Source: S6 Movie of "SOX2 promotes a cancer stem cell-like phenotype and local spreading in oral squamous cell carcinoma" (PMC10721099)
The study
The authors measure cancer stem cell marker genes in oral tumours and their margins, then transiently knock down SOX2 with siRNA in two human tongue squamous carcinoma cell lines, CAL27 and SCC15, and test migration, growth without attachment and response to cisplatin.

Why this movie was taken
It is part of the 3D tumour spheroid assay, which tests growth without anchorage to a surface. CAL27 cells treated with SOX2 siRNA were seeded at 15,000 cells/mL in ultra-low attachment plates in sphere medium. A separate movie shows CAL27 cells given negative control siRNA. This is a single greyscale transmitted-light view with no fluorescent marker described, taken at 10x on a Leica THUNDER DMi8 system. The caption gives 6 days of time lapse; the frame interval is not stated and no clock is printed. Scale bar 100 µm. The paper does not identify the blurred textured pattern in the background.

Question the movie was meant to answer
What do CAL27 cells treated with SOX2 siRNA do over time in non-adherent culture, and do they form spheroids, and of what number and size?

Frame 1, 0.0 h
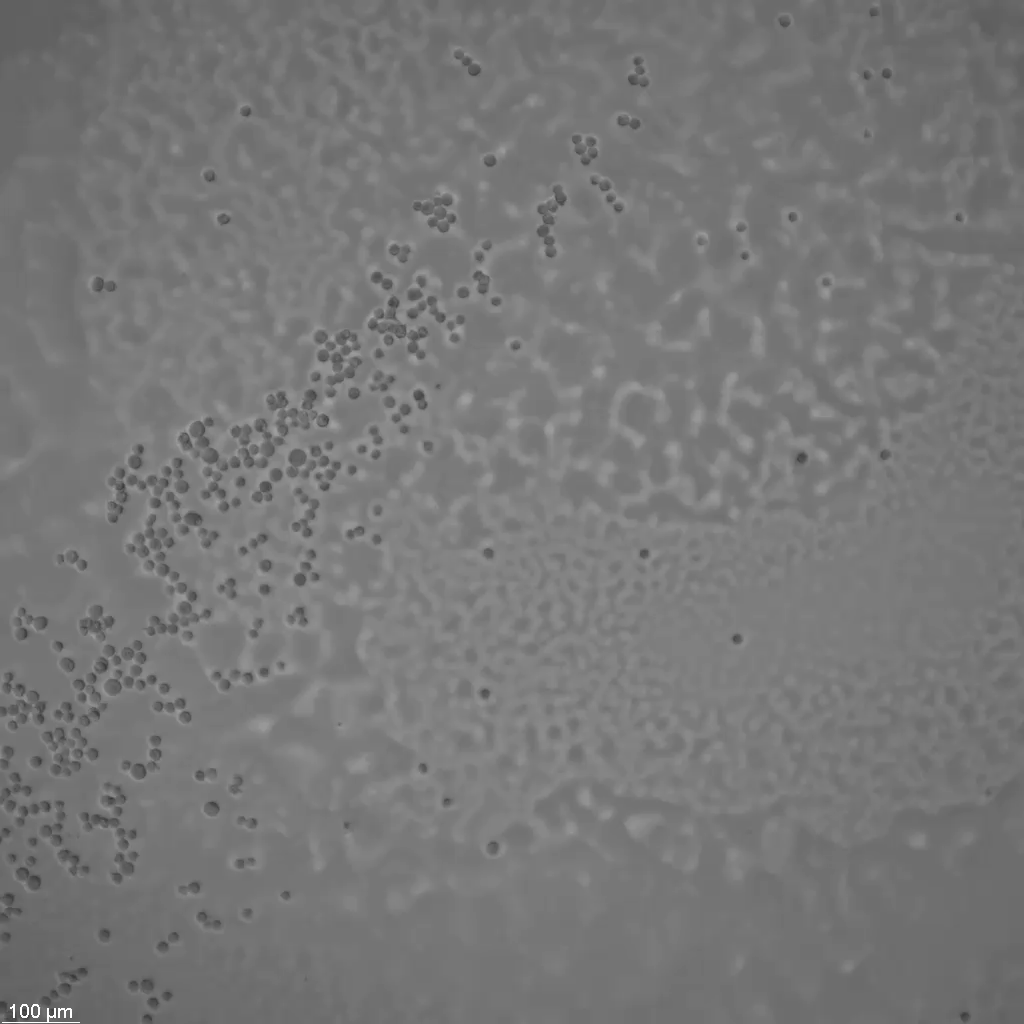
These CAL27 cells, from a human tongue squamous carcinoma, have lost the support an epithelial cell normally gets from its substrate. On ordinary plastic, integrins anchor such cells, let them spread and feed survival signals; on an ultra-low attachment surface most detached epithelial cells head toward anoikis. Carcinoma cells can escape by binding each other, in other epithelia largely through E-cadherin, and a self-renewing minority can then proliferate into a spheroid. SOX2, a transcription factor tied to stem-like states, is thought to support that minority, so siRNA against it tests whether anchorage-free survival and growth suffer. The knockdown is transient and would probably fade over six days, and nothing here reports SOX2 level.

At the start the cells are settled and rounded, with no spreading or protrusions, as expected without adhesion. Most are about 12–15 µm across, with a few near 20 µm that may be bigger, polyploid or about to divide. They lie as singles, short chains and loose one-cell-thick patches, densest along one drifted band. Individual outlines remain distinct even where cells touch, so these are contacts, not compacted spheroids. Early clusters therefore could reflect settling and aggregation; only later enlargement beyond merging would argue for clonal growth.

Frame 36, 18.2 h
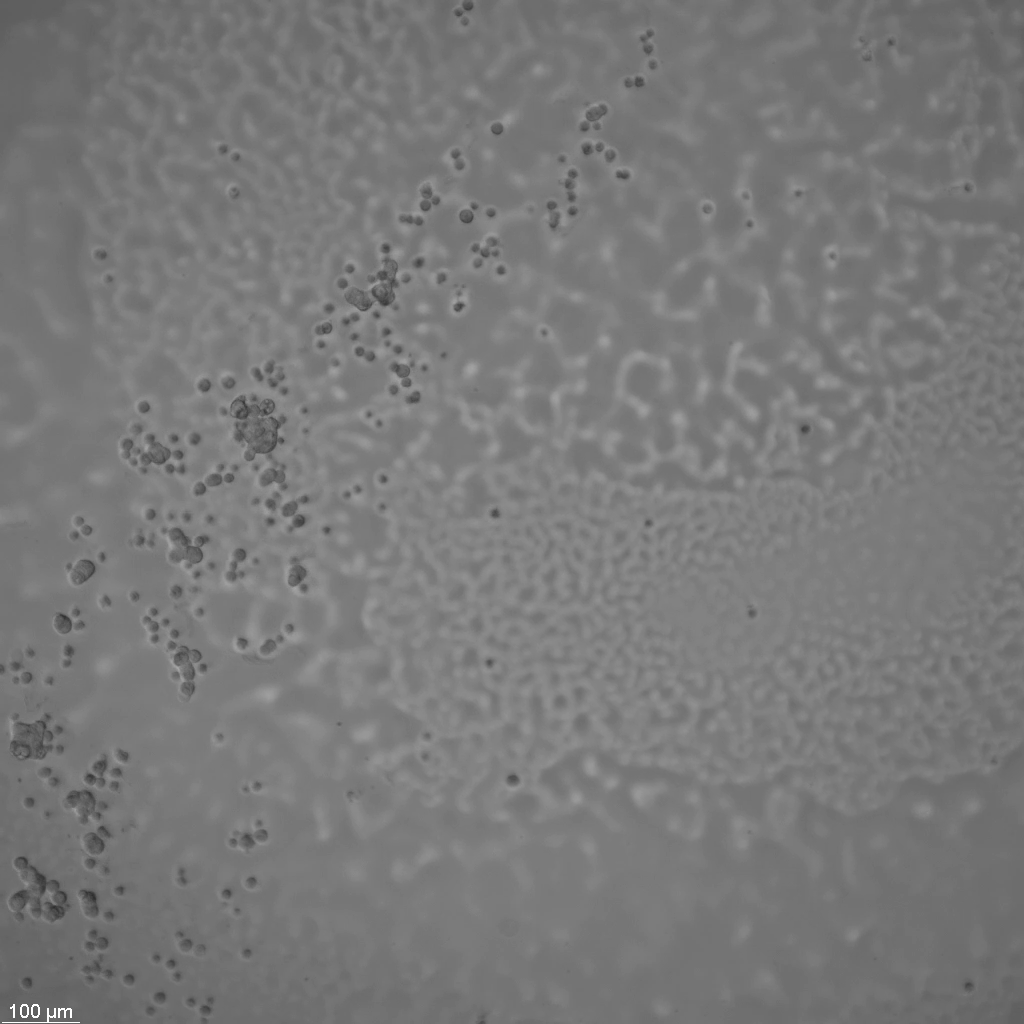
The CAL27 cells are building clusters mainly by finding and gripping one another. Within 3–6 h the scattered cells draw into chains and strands. By about 9 h these strands have broken and pulled in to thicker knots, which tighten more slowly afterwards. That is too quick for division to explain, so it is aggregation rather than clonal growth. Probably cadherin contacts mature and actomyosin tension then shortens the strands, as in other epithelial aggregates.

By 18 h cell borders are blurring inside the largest clusters, roughly 60–90 µm across and still lumpy, and a few small groups have become smooth ovals, so compaction has begun in places. The same hours also cost cells: loose single cells in the band rise from about 70 at 3–6 h to about 120 at 18 h, around the clusters and where strands lay earlier, while bodies wider than about 28 µm fall from about 20 to 14. Strands therefore release cells as they contract. These may be less cohesive cells squeezed out or cells entering anoikis; without a viability marker the two cannot be separated. Cell–cell adhesion evidently persists after siRNA treatment, but this says little yet about self-renewal.

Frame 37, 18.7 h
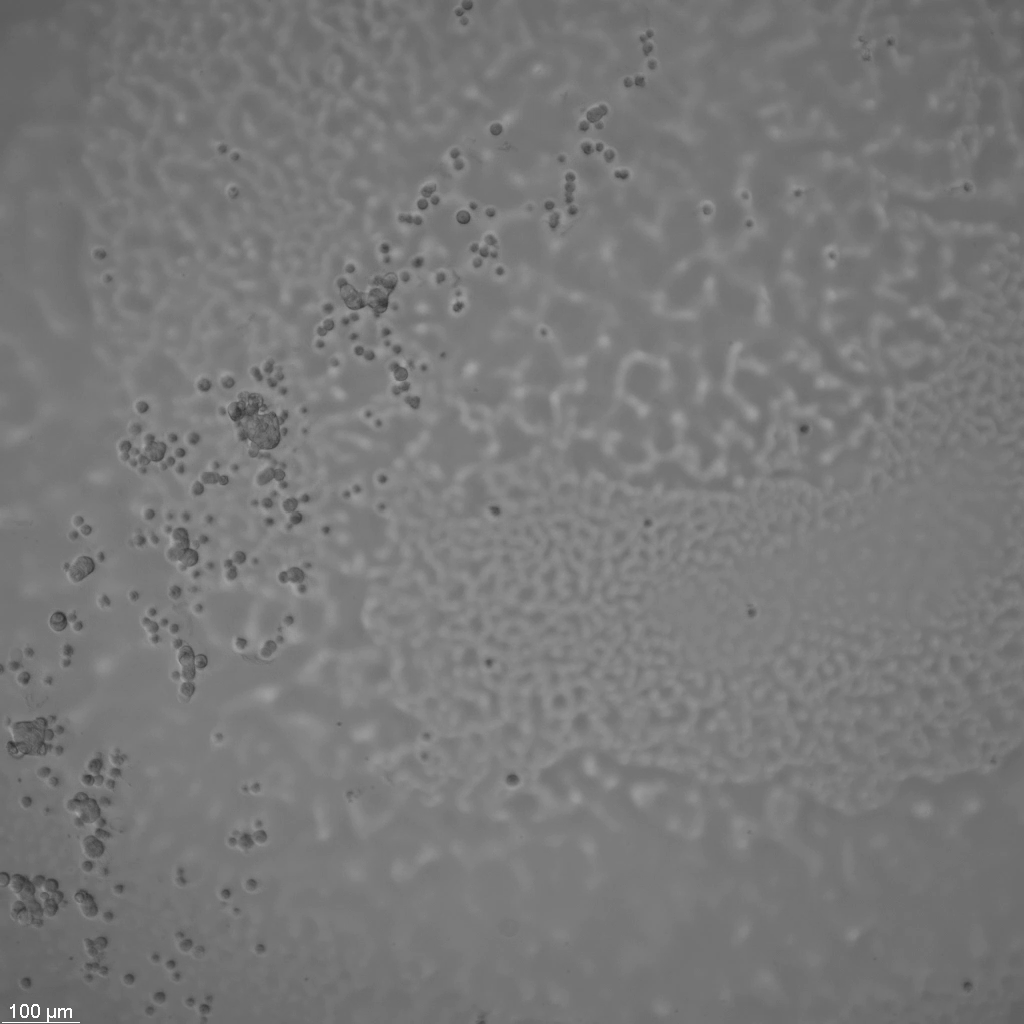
The clusters are still remodelling, and in this half hour the CAL27 cells inside them mostly change places without adding visible mass. The lobes of several groups shift and turn against one another. The largest aggregate gathers its upper cells and rounds its main body, while an open, branched group near the edge of the field folds into a broader clump. The loose single cells around them barely move. This suggests that the clustered cells are alive, with contacts that hold yet still slip, probably as cortical actomyosin tension works against cadherin adhesion.

One rounded body now shows a clear inner circle. It could be two overlapping cells, a vacuole or one cell enclosed in another, as in the entosis known from other detached epithelial cells; one frame cannot decide. I see no clear division, so aggregation remains the better explanation for cluster size.

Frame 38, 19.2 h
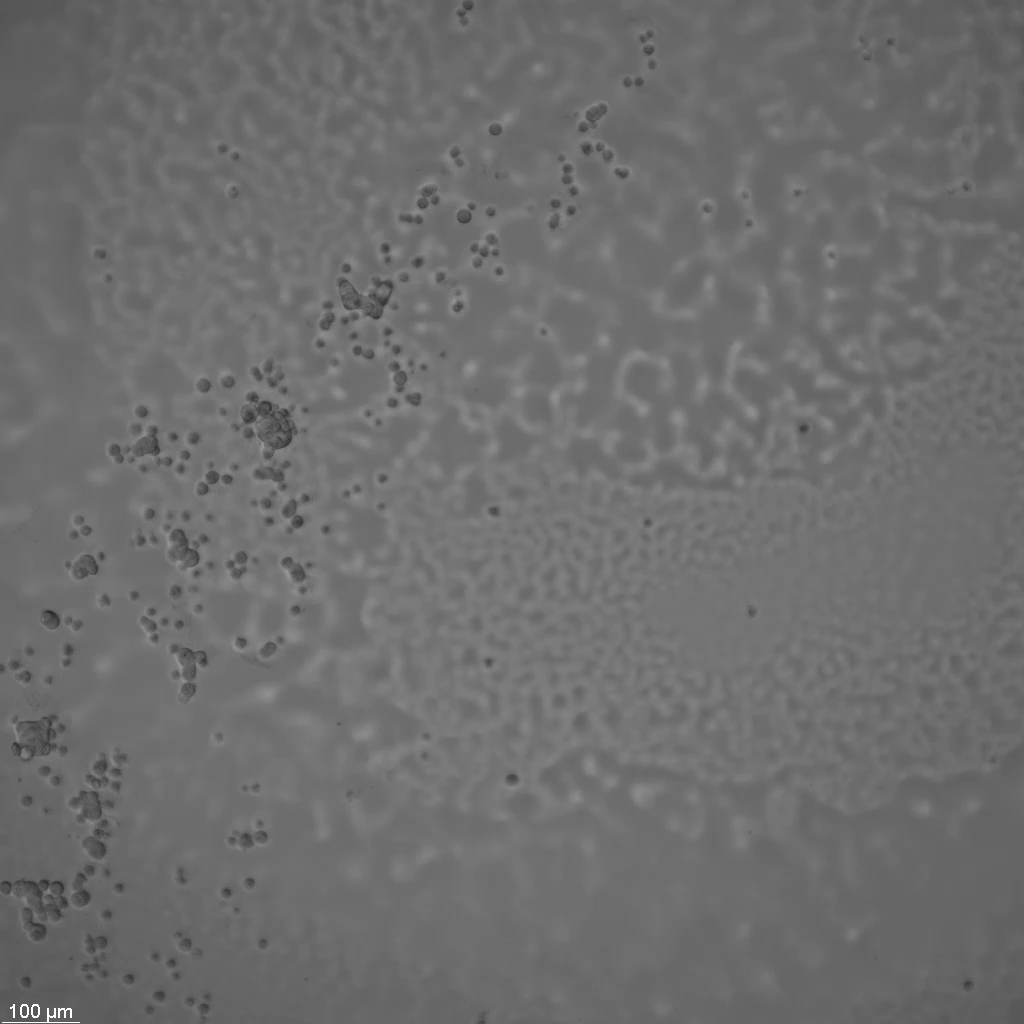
The CAL27 clusters are still fluid, and their remodelling runs both ways. The branched group near the edge, which had just folded into a clump, opens again into short arms, while a neighbouring small group shifts toward it. At the largest aggregate the main body stays compact, but the cells at its upper side stand out as separate round bodies again. One smooth oval becomes two-lobed, though a turn in view could add to that. So the last note's folding and gathering were fluctuations rather than steps toward a spheroid.

Active, slipping contacts could produce this if cortical tension is not yet matched by firm cadherin junctions, but no adhesion marker is available, and a control comparison would be needed to blame SOX2 loss. The body with the inner circle is now a plain oval, so overlapping cells or rotation become likelier than a stable enclosed cell, though entosis is not excluded. Loose cells mostly stay put, and I see no clear division or overall growth.

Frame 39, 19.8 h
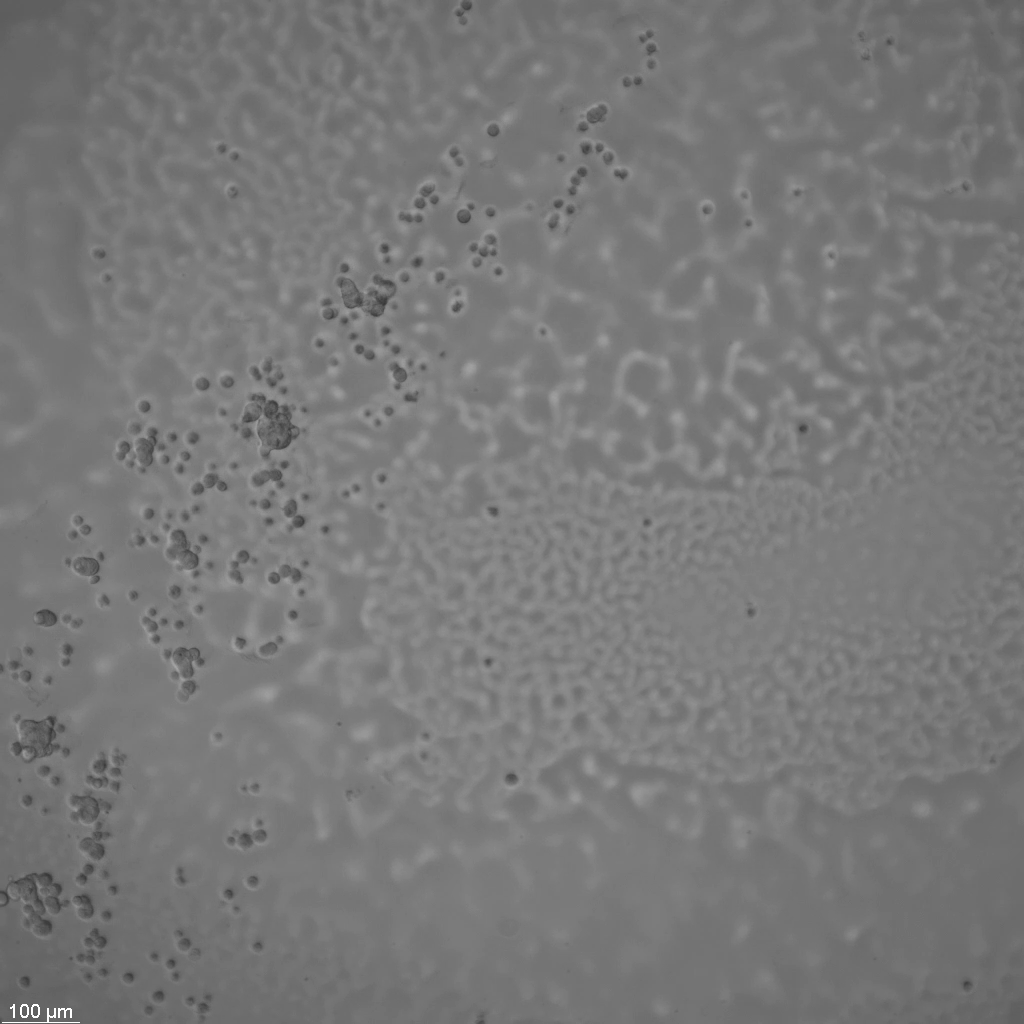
The CAL27 clusters keep rearranging with no clear gain in mass, and compaction is still reversible. The branched group near the edge draws its arms in again, while a two-lobed group higher up becomes one smooth oval. Elsewhere a tight elongated pair or small group gives way to three separate round cells, and a smooth oval becomes two-lobed. Those three cells probably came apart from existing contacts; I see no rounding followed by cleavage to support division.

The squarish aggregate keeps its inward-curving sides between cells at its corners, which would fit tension pulling across cohesive contacts, though no force is measured. The newly smooth oval and a nearby elongated body each show a rounded inner outline toward one end. Overlap during turning, a vacuole or an enclosed cell could explain this, so entosis deserves somewhat more weight than my last note gave it, but remains unproven. Most loose singles hardly move and are not joining clusters.

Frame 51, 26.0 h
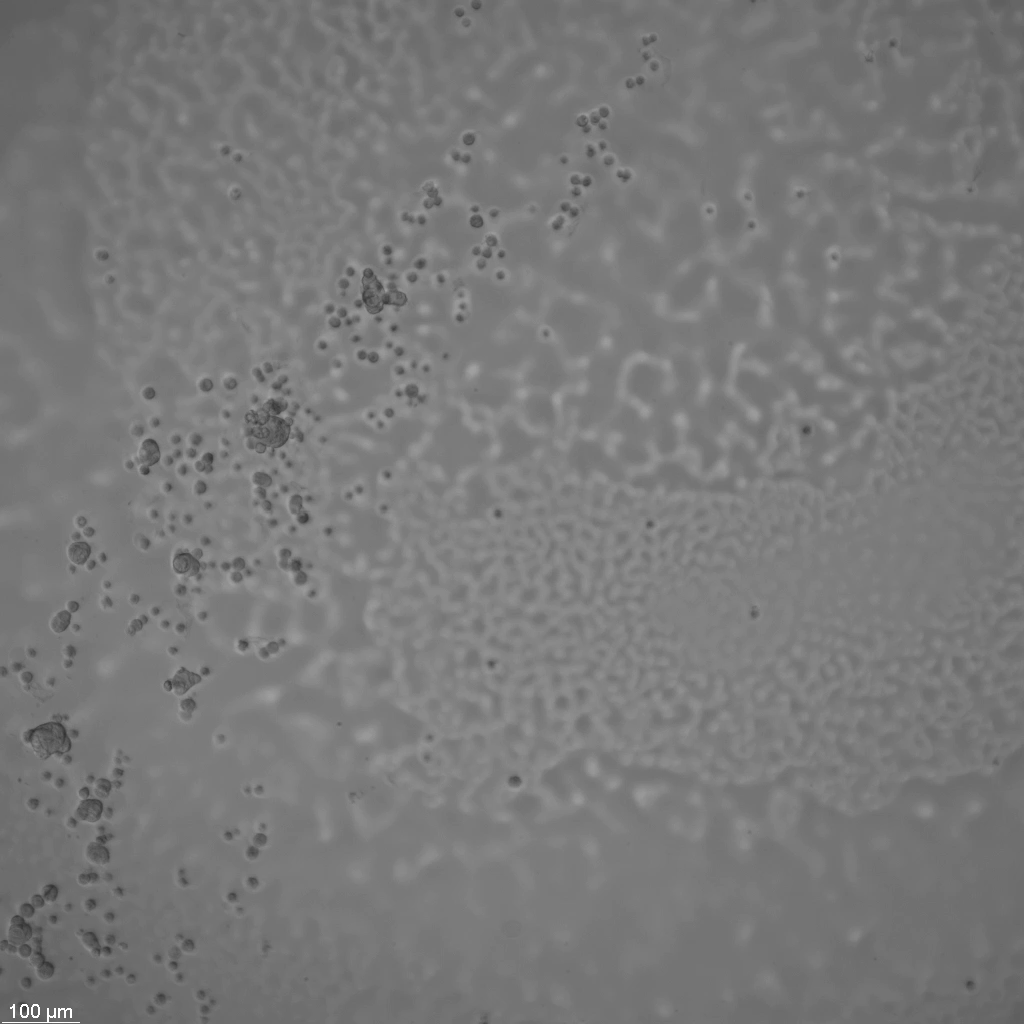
Over these six hours, the fluctuating contacts bring net compaction in several CAL27 groups, though not in all. A three-lobed chain in the middle of the band shortens, reopens and finally draws into one rounded body. The lumpy group above it becomes a compact oval, and the squarish aggregate fills in much of its inward-curving outline after passing through a pointed shape. My earlier reading of these movements as mere fluctuations was therefore too strong: probably cortical tension and maturing cell–cell adhesion sometimes ratchet slipping contacts into a tighter arrangement.

Other contacts fail. The branched group at the edge opens into a beaded arc, and a tight group at the sparse end of the band separates into round cells. The newly rounded body shows a strong inner circle, which still fits overlap, a vacuole or entosis. The largest aggregate stays about 60 µm across, many loose cells remain outside, and I see no clear division, so rearrangement still outweighs any evidence of clonal growth.

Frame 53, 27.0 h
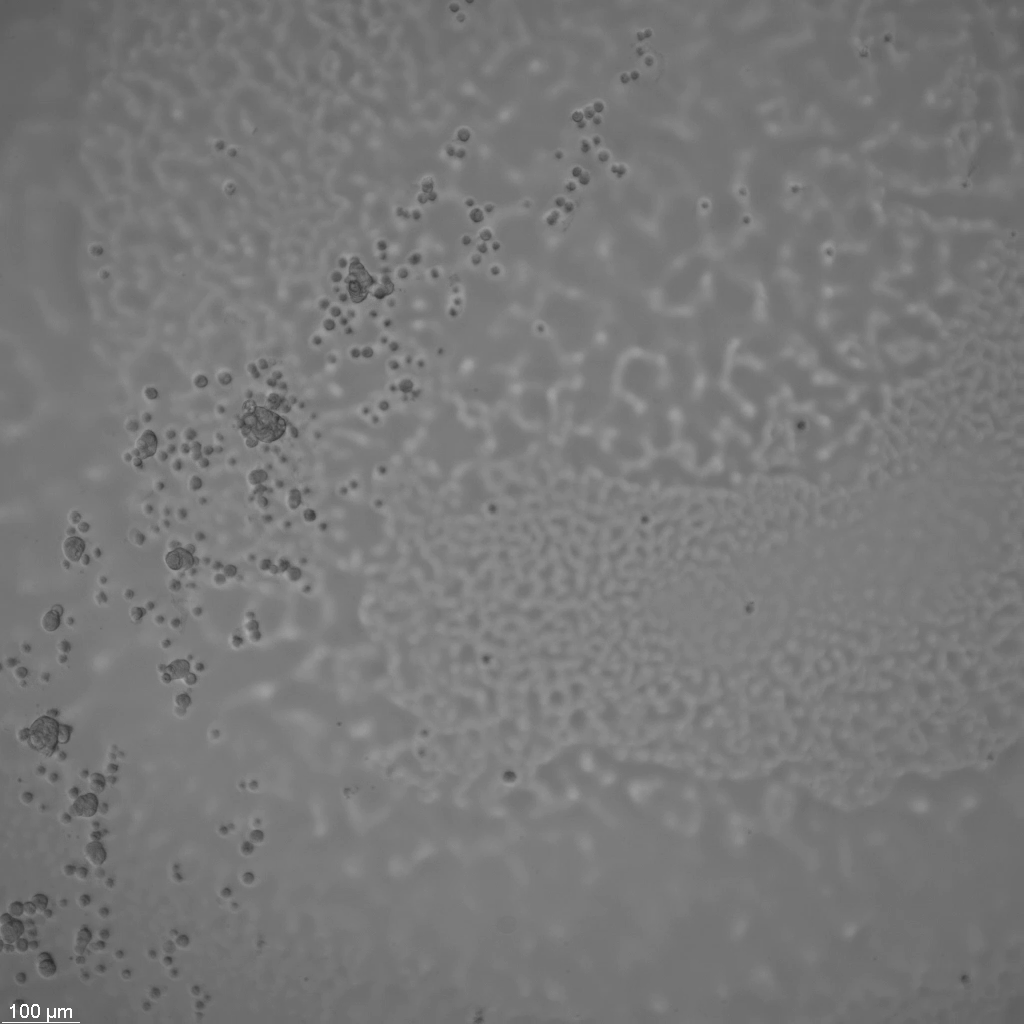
The larger CAL27 groups are sorting cells as well as tightening: some are drawn into a cohesive core while others are left bulging at its rim. In the largest aggregate, several round cells on one side sink into a smoother body, though a few still protrude. The big group further down the band rounds up its core but leaves distinct cells at its flanks. Uneven adhesion or cortical tension between cells could produce this, without any visible gain in mass.

Weaker contacts still give way. The squarish aggregate, which seemed to be filling in, again has a small core with round cells at its corners, so that gain was reversible. A tight little group beside the largest aggregate loosens into separate cells, while the beaded arc at the edge gathers in again. The inner circle in the rounded body gives way to curved internal borders, favouring overlapping cells over a stable engulfed one. I see no clear division.

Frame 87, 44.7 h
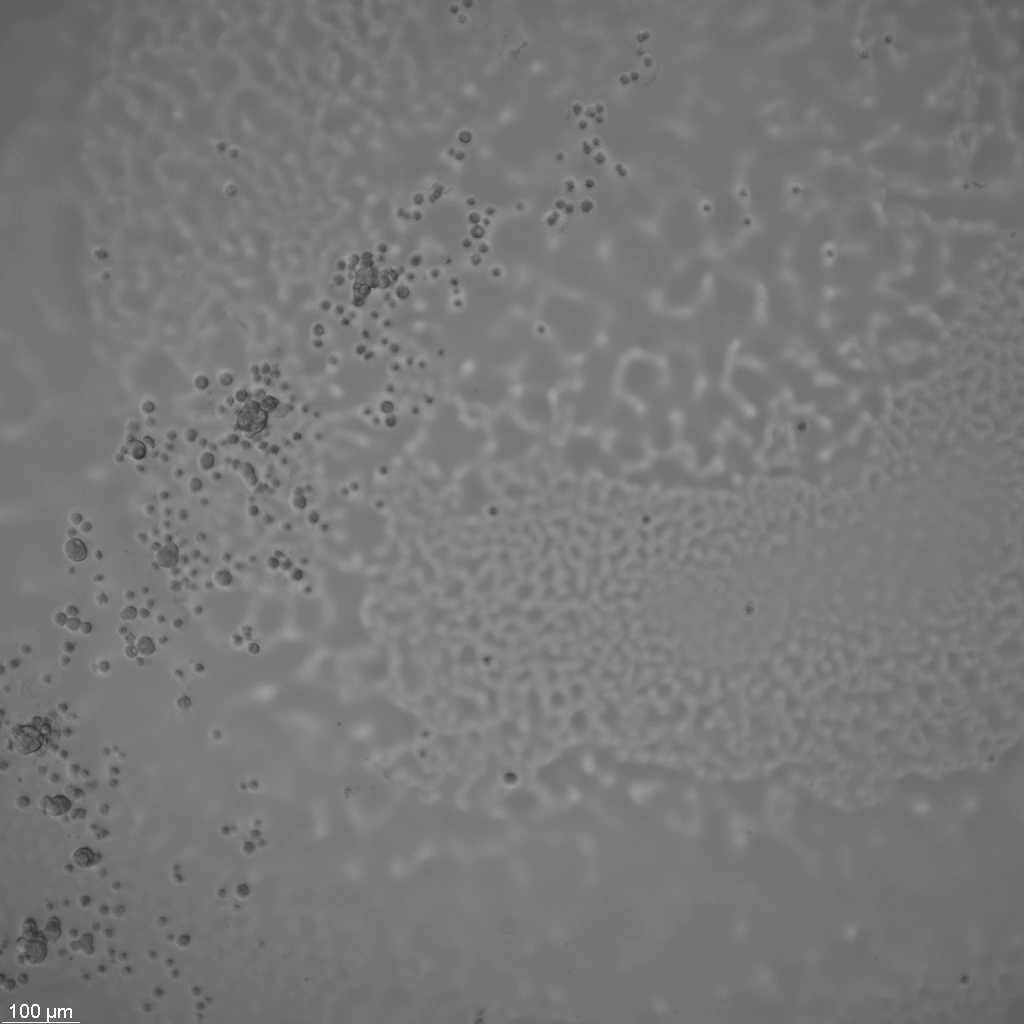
The CAL27 cells keep making and breaking contacts, and by about 45 h they have still not built a growing spheroid. Aggregates lose cells instead: loose singles in the band rise by about a quarter, from roughly 140 to 177, while bodies wider than about 28 µm fall from about 14 to 10. The area covered by cells does not grow, so shedding explains the extra singles better than division. The squarish aggregate moves roughly 50 µm within six hours and meets neighbouring cells, then comes apart into separate round bodies. Nearby loose cells barely shift, so contact-driven pulling is likelier than drift. A compact oval toward the edge stretches into a chain, then opens into four separate cells. I see no cleavage, so separation is the better reading, though division is not excluded.

Small groups round up more stably: one pair fuses its outline into a single body by 39 h, and a neighbouring oval becomes a smooth sphere about 30 µm across. The largest aggregates end lumpier, with cells distinct again, so the sorting I proposed at 27 h was not lasting.

Scattered cells at the sparse end remain similar in number and size, arguing against clonal growth there. Cell-cycle arrest or slow death could explain this, and only the control can show whether SOX2 loss contributes.

